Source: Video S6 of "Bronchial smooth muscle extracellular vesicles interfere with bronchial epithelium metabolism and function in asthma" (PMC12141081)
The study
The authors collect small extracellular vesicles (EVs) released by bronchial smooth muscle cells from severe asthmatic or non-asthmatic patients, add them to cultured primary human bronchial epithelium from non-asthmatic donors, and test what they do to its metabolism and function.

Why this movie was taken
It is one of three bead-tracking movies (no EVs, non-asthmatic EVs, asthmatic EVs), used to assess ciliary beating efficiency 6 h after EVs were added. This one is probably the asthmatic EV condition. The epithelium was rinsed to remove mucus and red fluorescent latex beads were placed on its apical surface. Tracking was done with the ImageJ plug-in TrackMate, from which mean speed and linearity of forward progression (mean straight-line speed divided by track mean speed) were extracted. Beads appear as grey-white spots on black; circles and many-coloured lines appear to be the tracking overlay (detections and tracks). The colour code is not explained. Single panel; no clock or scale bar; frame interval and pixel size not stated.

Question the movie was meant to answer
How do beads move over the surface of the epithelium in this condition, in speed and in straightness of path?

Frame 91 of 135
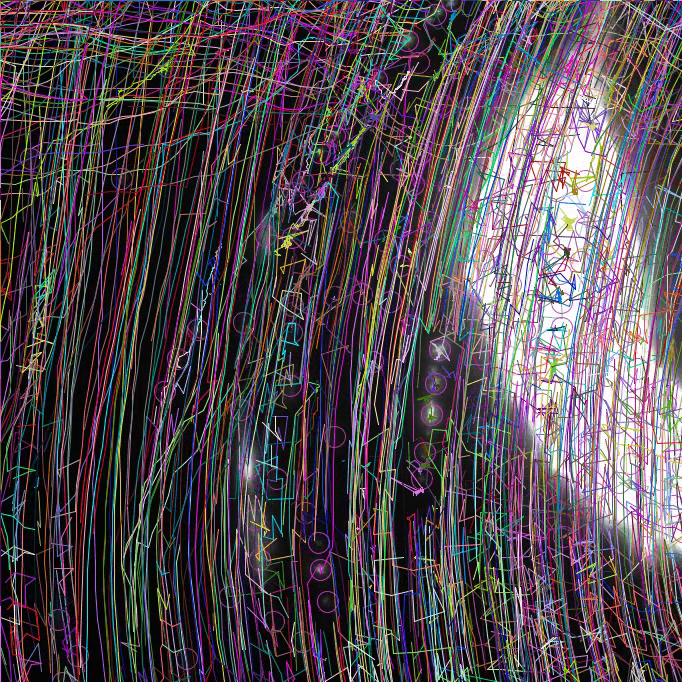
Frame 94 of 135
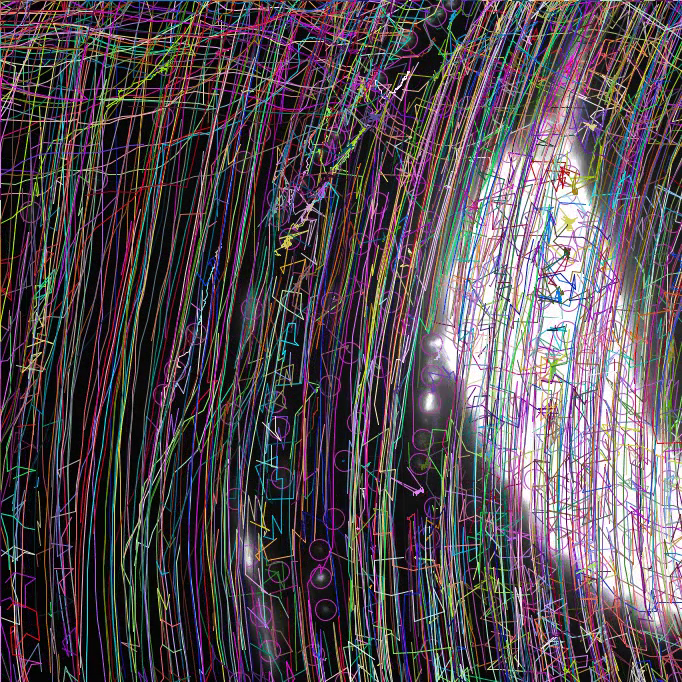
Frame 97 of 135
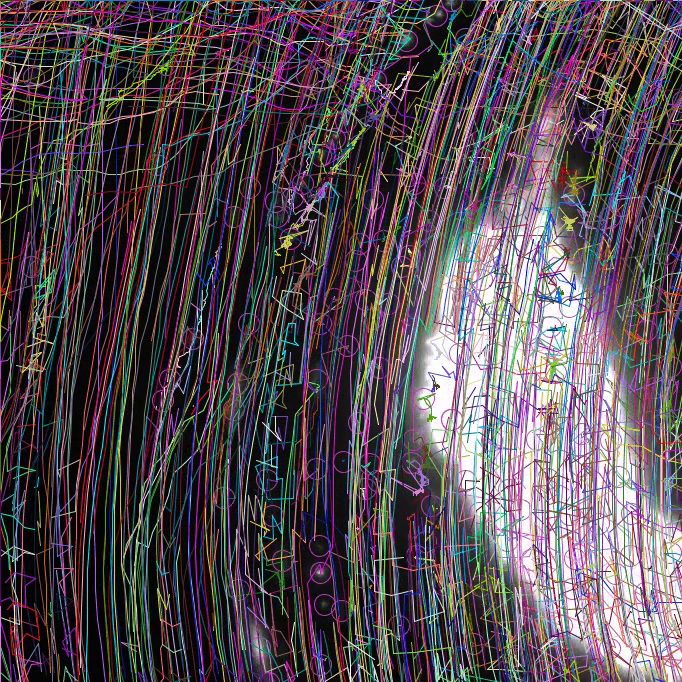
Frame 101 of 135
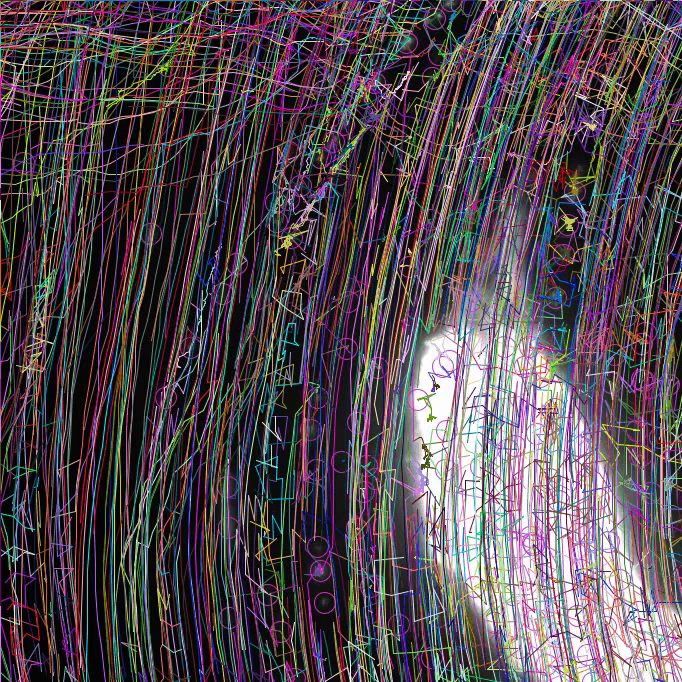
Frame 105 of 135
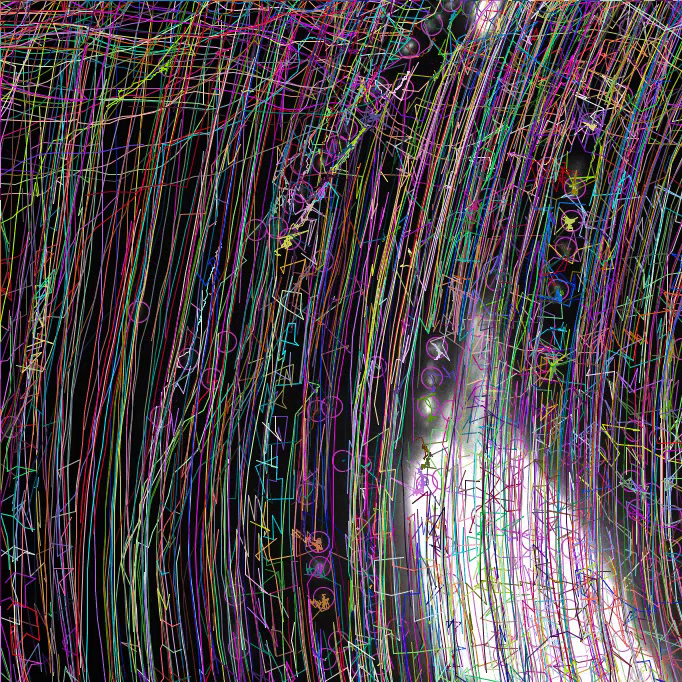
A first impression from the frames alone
A held row recoils against the current before the mass covers it, then is stretched again. Seen: from about frame 89 to 94 the row's beads move upstream while the mass's flank is still a visible distance away. The row shortens and is then hidden. It reappears displaced upstream near frame 104 and regains its earlier length by about frames 112-119, while the mass moves downstream throughout. A push or drag by the mass should move the beads downstream. Inference: the row is an elastic strand normally kept taut by ciliary flow, and the bulky body locally weakens the flow or shear at strand height, so the strand relaxes. The row would then work as an in-place gauge of near-surface drag. Deformation of the cell sheet, cilia contact or glare remain possible.

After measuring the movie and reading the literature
Held bead rows spring upstream as clump passes
In one movie, two rows of beads held on a sheet of human airway cells shifted back against the current as one very large clump came near, and the better-seen row shortened by 8% and then regained its length after the clump left, as if it sat on an elastic thread that the current normally keeps taut.

The flow beside the held beads, which the proposed cause depends on, could not be measured, and nothing here labels a strand or mucus. What follows separates what was seen from that.

Cilia drive fluid and beads down the field, but some beads are held in rows lined up with the current. One very large bright mass passes once. As it nears, the mid-field row springs back upstream, 5 of 5 beads. All lie within 0.6 px of baseline at frame 89, move from frame 90 with the bright flank 100 px away, and by frame 94 are 10 to 19 px upstream, the downstream ones most. The first-to-fourth bead distance falls 8%, from 104 to 96 px, and is back to 103-105 by frames 113-116. It had crept up from 95 px since frame 1. This is how an elastic link anchored upstream behaves when unloaded and reloaded.

For this row the artefacts fail. A background-corrected centroid gives the same path, bead width and brightness hold, and the beads are still upstream when the glare lies downstream. Two of two small bodies passing nearby caused nothing.

A second row gives weaker support. Three of its 4 beads shift upstream before being covered and the fourth does not. An independent centroid agrees for one bead and is unusable for two. As the tail leaves, this row is carried downstream, then swings upstream. A third held object, a single bead, moves downstream first, and did the same earlier without the mass. So 2 of 3 held objects recoil on approach.

The mass travels at 20-22 px/frame, while three other bodies move at about 26-29. A slow bulky body could hold back fluid beneath and just ahead of it and so unload the strand. I put this at about 45%. Against it, a clump 180 px away did not slow, the second row was dragged downstream, and the first row's initial shift was almost rigid. Contact with, or lifting by, an unlabelled gel margin is the main rival, at about 30%.

The paper's bead results are speed and linearity averages, at 6 h in Figure 5 and at 24 h in Supplemental figure 7. Neither shows held rows, and the passages read do not mention them. The nearest known work is elastic recoil of anchored mucus strands in cystic fibrosis pigs (PMC9060506). What is left as new is recoil and re-stretching timed to a passing clump, bead by bead, in a human culture: one event in one movie, with the two other bead movies offering no test. Raw frames with small tracers beside the strand, and mucin labelling, would decide.

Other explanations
1) Contact with or lifting by an unlabelled gel margin of the mass. FOR: rigid first shift, sideways shift up to 8 px away from the mass, right-hand row carried downstream as the tail leaves. AGAINST: a push by a flank moving downstream should not send beads upstream; motion starts at a 100 px gap from the bright edge (a dark margin could be wider than that edge). About 30%.
2) Flow around the mass with true local backflow. FOR: signs differ by position. AGAINST: the mass is slower than other bodies, which in a simple two-dimensional picture would speed up flow at its flank; the lower-left bead made a like jump without it. About 15%.
3) Camera, stage or whole-sheet motion. Excluded as a common shift: at frame 94 the row is 10-19 px upstream and the lower-left bead 11 px downstream. Local deformation of the cell sheet is untested, as no cell landmarks are visible. About 5%.
4) Glare or tracker error. Rejected for the mid-field row, about 2%; for the right-hand row only partly tested.
5) Tilt or sideways bowing. An 8% shortening needs about 23 degrees (my calculation); bead C did not defocus and the x-positions show no bow. About 3%.

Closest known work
NEAREST, opened in part: PMC9060506, elastic mucus strands in CF pigs. Same: one-end-anchored strands stretched by cilia recoil against transport, in vivo and ex vivo under saline; recoil when elastic force exceeds ciliary force. Differs: gland strands in pig trachea, abrupt recoil, and in the passages read no passing body as trigger. LEFT AS NEW: recoil and re-stretching timed to a passing clump, with strain measured bead by bead, in human culture; one event.
PMC5596833 (opened in part): mucus bundles slower than the liquid, proposed to be held by goblet-cell MUC5AC; no recoil in the passages read.
PMC10661087 (opened in part): bead-spring strand model with drag and goblet-cell bonds; uniform constant flow, no passing body.
PMC8620232 (opened, few matching passages): goblet-cell threads; no recoil in the passages seen.
PMC9453173 (not opened; search opening): recoil in CF pigs.

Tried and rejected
Linking moving detections: 55 triplets against 4 by chance, too few to map flow. Correlation velocimetry: weak peaks, no value beside the row, and known speeds recovered only in some far windows, so it supports neither slowing nor its absence. Centroids of B and D locked onto overlay; centroids of R2 and R4 likewise. Late recovery amplitudes fitted for D and E are extrapolated and unused. The strain gradient was flat at frame 91 (r = -0.47) and -0.84 to -0.99 at 92-94; the upstream zero point varied (y 152-229), so the anchor position is not fixed. mmc5 candidates are mixed with traffic; mmc6 has one held bead (frames 90-225) with no large mass over it.

